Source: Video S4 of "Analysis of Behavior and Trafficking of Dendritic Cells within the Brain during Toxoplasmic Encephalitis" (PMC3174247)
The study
The authors use live imaging, reporter mice and fluorescent or ovalbumin-expressing Toxoplasma gondii to study dendritic cells (DCs) in the brain of chronically infected mice: their behaviour, their contacts with T cells and parasites, and how they get there.

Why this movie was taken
It is part of setting up an adoptive transfer method for following DCs. Mice received ovalbumin-specific OT1 T cells expressing GFP (green) and were infected with ovalbumin-secreting parasites (PruOVA). Three weeks later, splenic DCs labelled with the dye TRITC (red) were injected intravenously; the brain was imaged 24 hours after that. Two-photon imaging of a live brain slice at 37°C; each frame is a maximum projection of a 30 µm stack (6 µm steps). Single panel. The methods give 25–30 s between frames for time-lapse sets in general; no clock or scale bar is visible. Blue is second harmonic signal in another video of the paper; it is not defined for this one, nor are the small yellowish spots.

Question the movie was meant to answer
Can transferred DCs be seen in the infected brain, and if so, where are they relative to the T cells and how does each population behave?

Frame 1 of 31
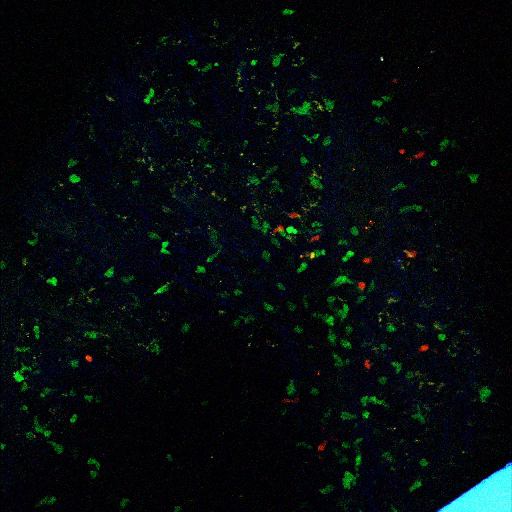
This slice of chronically infected brain holds two tracked immune populations: GFP-expressing OT1 cells, CD8 T cells that recognise an ovalbumin peptide on MHC class I, and TRITC-labelled splenic DCs transferred a day earlier. *Toxoplasma* persists in the brain mainly as cysts in neurons, and CD8 T cells help keep it in check. Healthy brain parenchyma holds few T cells or DCs; infection-driven inflammation recruits both from the blood. Because these parasites secrete ovalbumin, OT1 cells can meet their antigen here, possibly presented by DCs. The movie asks whether injected DCs reach this tissue, and whether they stop, move or engage T cells.

At the start, the T cells are already widespread and far outnumber the DCs, as expected three weeks into infection. Many are elongated or irregular, a shape consistent with crawling. Only a dozen or so labelled DCs appear, mostly compact and some drawn out, and most lie in the same half of the field as a dense T cell zone. Several sit beside T cells, and at one spot the two labels coincide. That could be contact, dye uptake or cells stacked in the 30 µm projection. The small dual-signal specks are probably autofluorescent granules. The parasites are not identifiable, so antigen sites remain unknown.

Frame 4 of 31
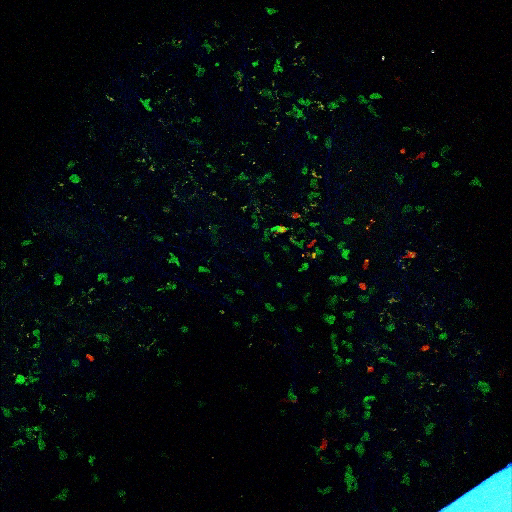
Many T cells are crawling through the tissue while most DCs hold position, so the two populations already behave differently. Several T cells move by about a body length or more and change outline between frames, as expected when actin pushes the front forward and myosin pulls the rear. A few rounded T cells barely move; they may be arrested on a target, or unhealthy or dead in the slice. The DCs are not inert: some reshape or lengthen on the spot, and two shift by about half a body length, one in the central cluster and one farther down among the T cells. In a pair at the upper right, one DC already holds out a thin process toward its neighbour. All this suggests sampling of the surroundings with little travel so far.

In the central cluster, a bright T cell beside a DC moves onto it, then extends past its far side. The overlap fits T cell scanning of a DC surface, though the projection cannot prove contact, and peptide recognition is not shown. The nearby dual-label spot stays put while its neighbouring T cell changes shape, which makes chance stacking with a moving T cell less likely and dye uptake or autofluorescence more plausible.

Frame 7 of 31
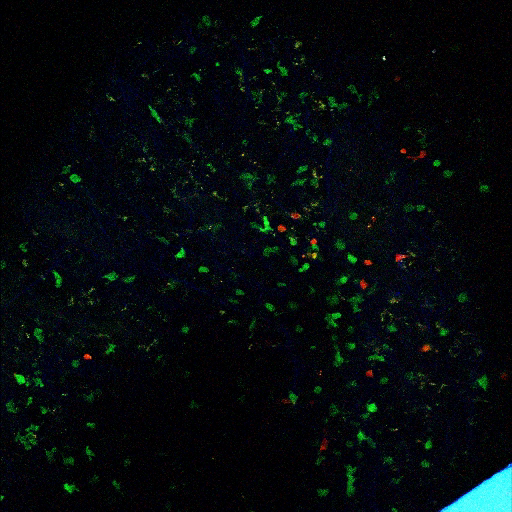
The bright T cell in the central cluster crosses its DC and lets go on the far side, so this was a brief encounter rather than a stable arrest. Its body moves beyond the DC while the trailing end still overlaps it; then the rear pulls free and the cell lengthens in a new direction. That order fits a cell crawling onward over the DC, not one recoiling from it. The DC stays put and keeps its TRITC label. Separation within a few frames, probably about a minute or two, fits scanning without a lasting stop signal. It does not show whether this DC carried ovalbumin peptide, and primed T cells can also respond during short contacts.

Elsewhere T cells keep crawling, one stretching into a spindle as it advances, while a few rounded or compact ones stay in place. Most DCs remodel on the spot: one in the cluster rounds up, and the upper-right DC keeps its process toward its neighbour. One DC to the right of the cluster does travel. It stretches out, draws in its rear and ends about a body length along, against the rim of a ring of small specks that has structural signal at its edge. If that signal is second harmonic from collagen, as in another video of the paper, the ring is probably a vessel, but this is a guess. The dual-label spot remains fixed while nearby cells change.

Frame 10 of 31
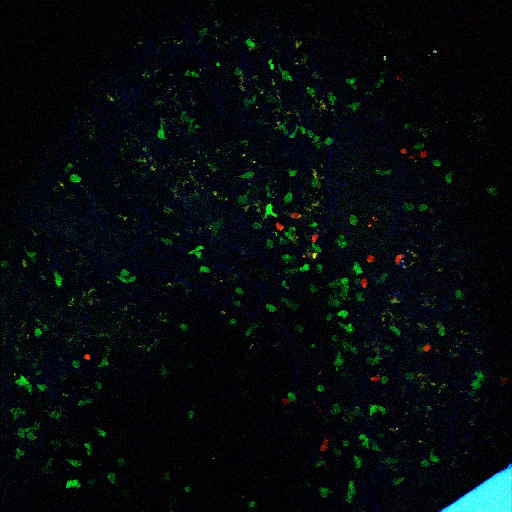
The T cells keep probing and crawling, and the bright one that left its DC does not go far. It advances about a body length, then branches in several directions among the nearby DCs, with no clear new overlap, so it is probably still exploring locally. To its left, another T cell creeps forward and forks at its front, as if actin-driven protrusions were testing two paths. The upper spindle-shaped cell gathers its body at the leading end and drags a thin tail, a typical crawling polarity. Two T cells to the left of the cluster converge until their outlines merge, while several others line up in a row, perhaps along a vessel or matrix fibre, though no track is resolved.

Most DCs again stay put and remodel. One in the lower right is an exception: it has crept about one and a half body lengths since the start, and its narrowed end now reaches toward a compact T cell that has hardly moved. Here the DC, rather than the T cell, makes the approach. In the upper-right pair, the process is strongest in frames 8 and 9, then thins near the cell body until its outer part stands almost alone. It could be a retracting probe, or a lasting process that partly leaves the imaged depth.

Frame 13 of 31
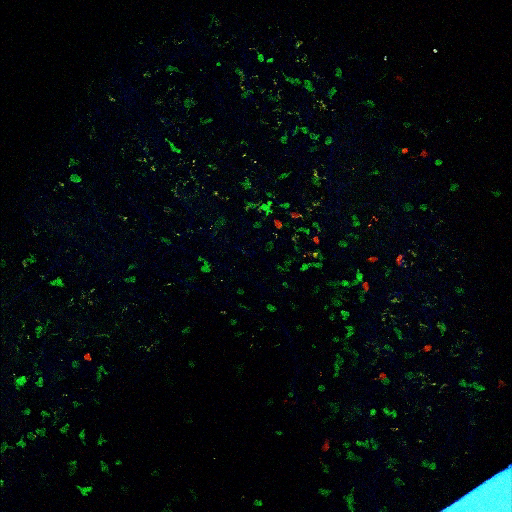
The T cells keep making and breaking short contacts, with each other as well as with DCs. The forked T cell left of the central cluster resolves its two fronts by crawling into the T cell just below it, and their outlines merge. The pair that had merged farther left comes apart again, so that meeting was a passing one. The upper spindle-shaped cell advances about a body length and stretches out, still strongly polarised.

The bright T cell does the opposite: it gains extra branches but hardly moves. Several fronts probably compete without one winning, as in a pause for local search. It stays close to two DCs without clearly overlapping either.

To the lower right of the cluster, a T cell crawls about a body length and comes up against a DC, which turns and shifts slightly. Farther down, the DC that had been approaching a T cell now creeps onto it, completing an advance of nearly two body lengths since the start. DCs can thus also close the gap, though true contact is unproven in projection and the approach need not have been directed at that T cell. Most other DCs hold position.

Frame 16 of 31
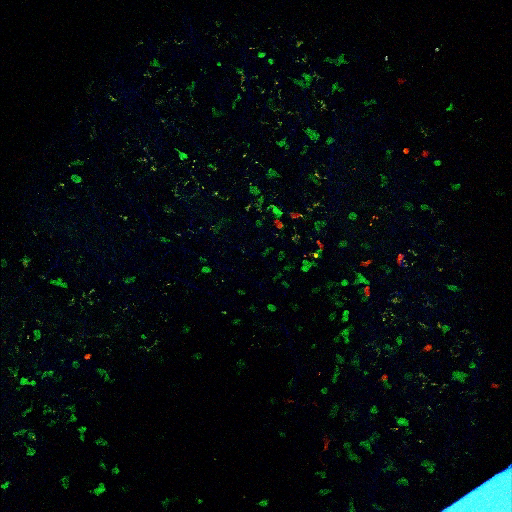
The bright T cell ends its pause and returns to the DCs. It pulls in its extra branches, arches toward the DC pair with two downward extensions, then settles into one compact body against the DC below, close to its partner. One front has probably won out over the others, and this return fits repeated local scanning, perhaps guided by chemokines or adhesion, without proving antigen recognition.

T cell meetings elsewhere stay brief: the two that merged left of the cluster part again, and the incoming one then fades, probably leaving the imaged depth, while its compact partner stays in place. Two others near the top converge. The upper spindle-shaped cell shortens as its rear catches up, leaving a thin tail.

The DCs mostly keep their places. One beside the dual-label spot lengthens and edges toward it as GFP signal gathers around the spot, probably from a T cell alongside. The spot itself brightens in both labels together, no more than it did before, so its own fluctuation explains this without T cell overlap. The two DC–T cell pairings to the lower right of the cluster persist, so some contacts outlast the first brief one.

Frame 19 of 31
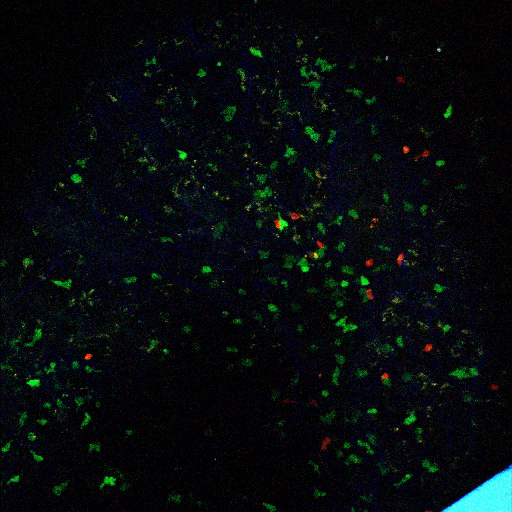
The bright T cell now moves fully onto the DC it had settled against, so its return becomes a second scanning contact. It first slides down over the DC's upper surface, trailing a thin tail, then shifts to the flank facing the partner DC and spreads there, with a point still reaching upward. The DC barely moves. The T cell stays on it across several frames but keeps changing position and shape, which suggests crawling over the surface rather than a rounded, fixed arrest; whether it senses ovalbumin peptide remains unknown.

The two DC–T cell pairings to the lower right persist, although the T cell of the nearer pair becomes more compact. A second, fainter T cell lies against the other flank of that DC, so one DC may hold two T cells at once. The DC just above that pair also rounds up in place. In the upper-right pair, the process had faded to a stub and now extends again along the same line. Either the DC probes repeatedly, or one lasting process moves in and out of the imaged depth.

Near the top, T cells crawl together into a loose group, while the tailed cell compacts with little travel.

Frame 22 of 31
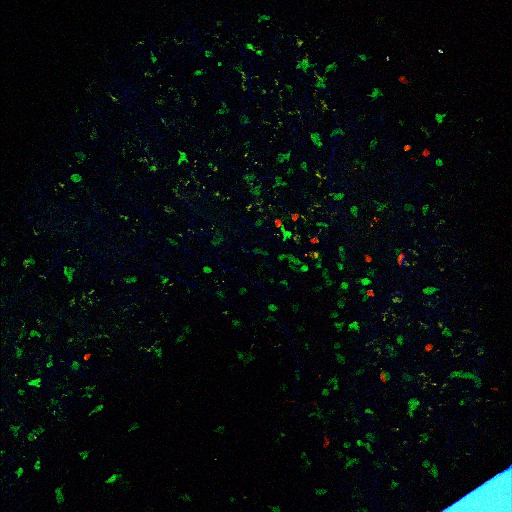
The bright T cell ends its second contact, crawling off the DC. It first slides along the DC's lower flank, then moves its body about a body length away while a thin extension still points back toward it. This tether is probably the trailing uropod, often the last part of a T cell to let go. The DC stays put and keeps its TRITC label, so this again looks like serial scanning rather than lasting arrest, although a brief antigen signal cannot be excluded.

Not all pairings release: both DC–T cell pairs to the lower right persist. In the farther one, the T cell slides from the DC's lower side to its flank and the DC lengthens alongside, so even this longer contact is mobile. The loose T cell group near the top briefly tightens, then opens into separate cells, arguing against stable clustering.

The upper-right DC keeps a thin, dim process toward its neighbour while its body rounds up. Near the top right edge, a faint DC has grown steadily brighter and broader, more likely by entering the imaged depth than by gaining dye. As GFP signal thins around the dual-label spot, the spot keeps both labels, so they probably belong to the structure itself.

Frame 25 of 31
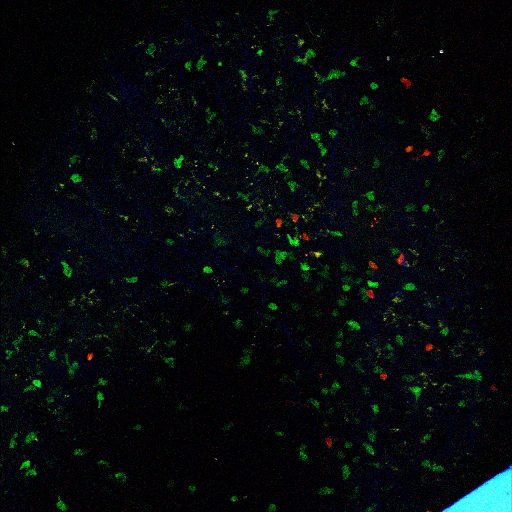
The bright T cell has finished its second DC contact but stays in the neighbourhood, and now a DC closes the gap. The T cell forks briefly, then draws its body farther from the DC it left, with extensions still pointing back. On its other side, a DC lengthens and then creeps about a body length toward it, ending almost beside it. That fits local DC migration, perhaps along shared chemokine or adhesive cues; deliberate attraction is only a guess.

One pairing to the lower right persists. In the farther one, the T cell crawls up over the DC's edge and off it, stopping less than about a body length away, and the DC becomes compact. This longer contact therefore ends by the T cell crawling off, within view.

Near the top right, one branched T cell outline resolves into two separate bodies. Separation of overlapping cells is likelier than division, since no rounded mitotic cell preceded it. In the upper-right pair, the DC still holds its thin process toward its neighbour. GFP signal has now cleared from around the dual-label spot, which keeps both labels without any T cell beside it.

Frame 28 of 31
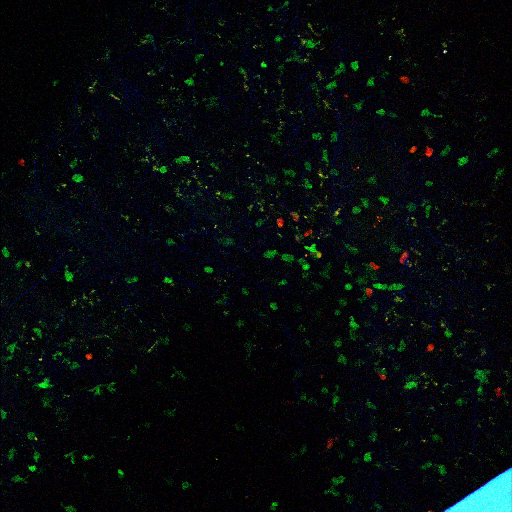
The bright T cell now leaves its DCs for a different target, reaching the dual-label spot. It first draws in its fork and rounds up just below the DC that had come closer, then spreads toward the spot until its tip touches it. That DC makes no clear pursuit, so its earlier approach need not have been attraction. Another brief T cell meeting plays out to the left, where two cells merge outlines, then separate into compact bodies.

To the lower right, the nearer pairing loosens: its T cell stretches sideways, its body lying more beside the DC, while a second T cell closes in from the far side, end to end. The farther DC again has a T cell against it, probably the same one returning, since it had gone less than about a body length. In the upper-right pair, the process is strong once more in frame 26, then shortens to a stub.

A DC appears abruptly at the left margin alongside newly visible T cells on the right, in the same frame as the whole field jumps slightly. A shift of the tissue in depth is likelier than fresh arrival from blood.

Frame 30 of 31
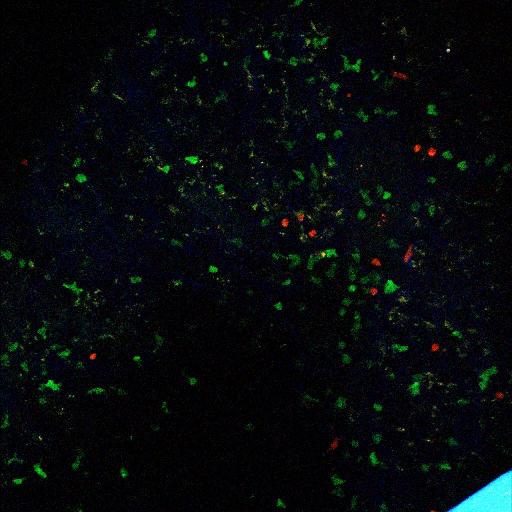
The bright T cell appears to crawl across the dual-label spot rather than stopping there. It spreads thinly over the spot, then gathers its body on the far side, about one body length along, with the spot at its edge. It dims midway as the imaged depth changes, so its identity is likely rather than certain. This adds another brief encounter to its serial scanning; the spot stays put, so it is probably fixed debris, an autofluorescent granule or a dye-loaded cell remnant.

The nearer pairing to the lower right also comes apart: its T cell draws back from the DC and merges outlines with the T cell that had been closing in. Long contact was therefore reversible. The farther DC vanishes within one frame, too fast for death or crawling. About a fifth of the T cells drop out of view in the same frame and the field jumps sideways, so the tissue has moved relative to the imaged depth.

Two DCs on the right now look like rods, one lying along the rim of the speck ring. They may have stretched, but the depth change could also reveal more of an elongated body. The upper-right pair stays rounded with at most a short stub. Labelled DCs thus persist among the T cells, though the movie does not show how they entered the brain.

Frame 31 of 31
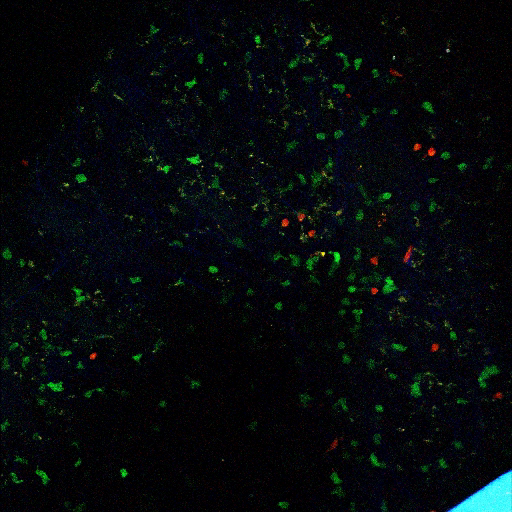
The bright T cell lets go of the dual-label spot, so this contact, like its DC encounters, is transient. In one frame it clears the spot, bends and draws out downward into a curved body with a dimmer tapering end, while the spot stays exactly where it was. That supports a fixed structure that the T cell merely crawled past, with no sign of arrest.

Other T cells keep moving and reshaping: a joined pair near the top right separates into two bodies, and one to the right of the central cluster lengthens. The three DCs of that cluster hold their places and stay compact, as does the rounded upper-right pair. The rod-shaped DC near the top right tapers with little travel.

The movie therefore ends with TRITC-labelled DCs lying among motile OT1 cells, mostly reshaping in place. Contacts are repeated and reversible, but without visible parasites or an activation reporter, it cannot show whether any involved ovalbumin recognition.

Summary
Chronic *Toxoplasma* infection draws T cells and DCs into the brain. There, CD8 T cells search by crawling, touching cells that may display parasite peptides on MHC class I. This movie has no clock. At the general 25–30 s interval it covers about 13–15 minutes, but another movie of the paper shows 20 s per frame (10 minutes), so durations are approximate.

About 90 GFP-expressing OT1 cells crawl and reshape throughout, while some 14 TRITC-labelled DCs mostly remodel in place. A typical tracked DC moves less than half as far per frame as a typical T cell. One bright T cell moves onto a DC by about frame 4, crosses it and leaves by frame 7. It then branches nearby (frames 10–13), returns to a DC (16–19), leaves again (22–25), and probably crosses a fixed dual-label spot (28–31).

Two DC–T cell pairings form by frame 13 and last longer. The farther begins when a DC creeps nearly two body lengths onto a T cell; that T cell crawls off by frame 25 but touches the DC again by frame 28. The nearer comes apart by frame 30. T cells meet each other and separate repeatedly. Late appearances and losses of cells (frames 28–30) accompany a jump of the field, so they reflect tissue movement.

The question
The movie answers this partly. Signal consistent with transferred DCs is clear from frame 1 and persists to frame 31. They lie among or beside OT1 cells, mostly in one half of the field, whereas T cells spread more widely. Frames 1, 10, 19, 25 and 31 show most DCs keeping nearly the same neighbourhoods while many T cell positions change. A few DCs creep one to two body lengths (frames 1–13, 4–7 and 22–25). Frame 19 shows a clear overlap with a T cell, and frame 25 its release. Projection cannot prove contact. One DC settles against a ring of specks with structural signal at its edge, perhaps a vessel. Antigen recognition, position relative to parasites, and the entry route remain unanswered, and TRITC alone cannot exclude dye passed to host cells.

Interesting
Several compact T cells, including one at the far left, hold position through frames 1–31 without a labelled DC beside them. They could be arrested on unlabelled host cells, or dying. I am confident they are stationary, but not why. Calcium reporters, a viability dye and labelled host antigen-presenting cells would help.

The bright T cell revisits one DC cluster (frames 4–25) before moving a short way off. Local chemokine or adhesive cues could confine its search, but chance is possible for one cell: brain CD8 T cells in other work fit correlated random walks [PMC10556561]. Tracking many cells against randomised paths, with chemokine receptor blockade and infection lacking ovalbumin, would test this.

One DC of the upper-right pair holds a process toward its neighbour from frame 1. It is strongest around frames 7–9, fades to a stub by frame 16, regrows by frame 20, peaks again at 26 and is short afterwards, always along the same line. This could be repeated sampling, DC–DC communication, or one lasting process moving through the imaged depth, which also changed. I am fairly sure of the signal's rise and fall, unsure of its cause. Finer z-steps, a membrane label and actin inhibition would test it.

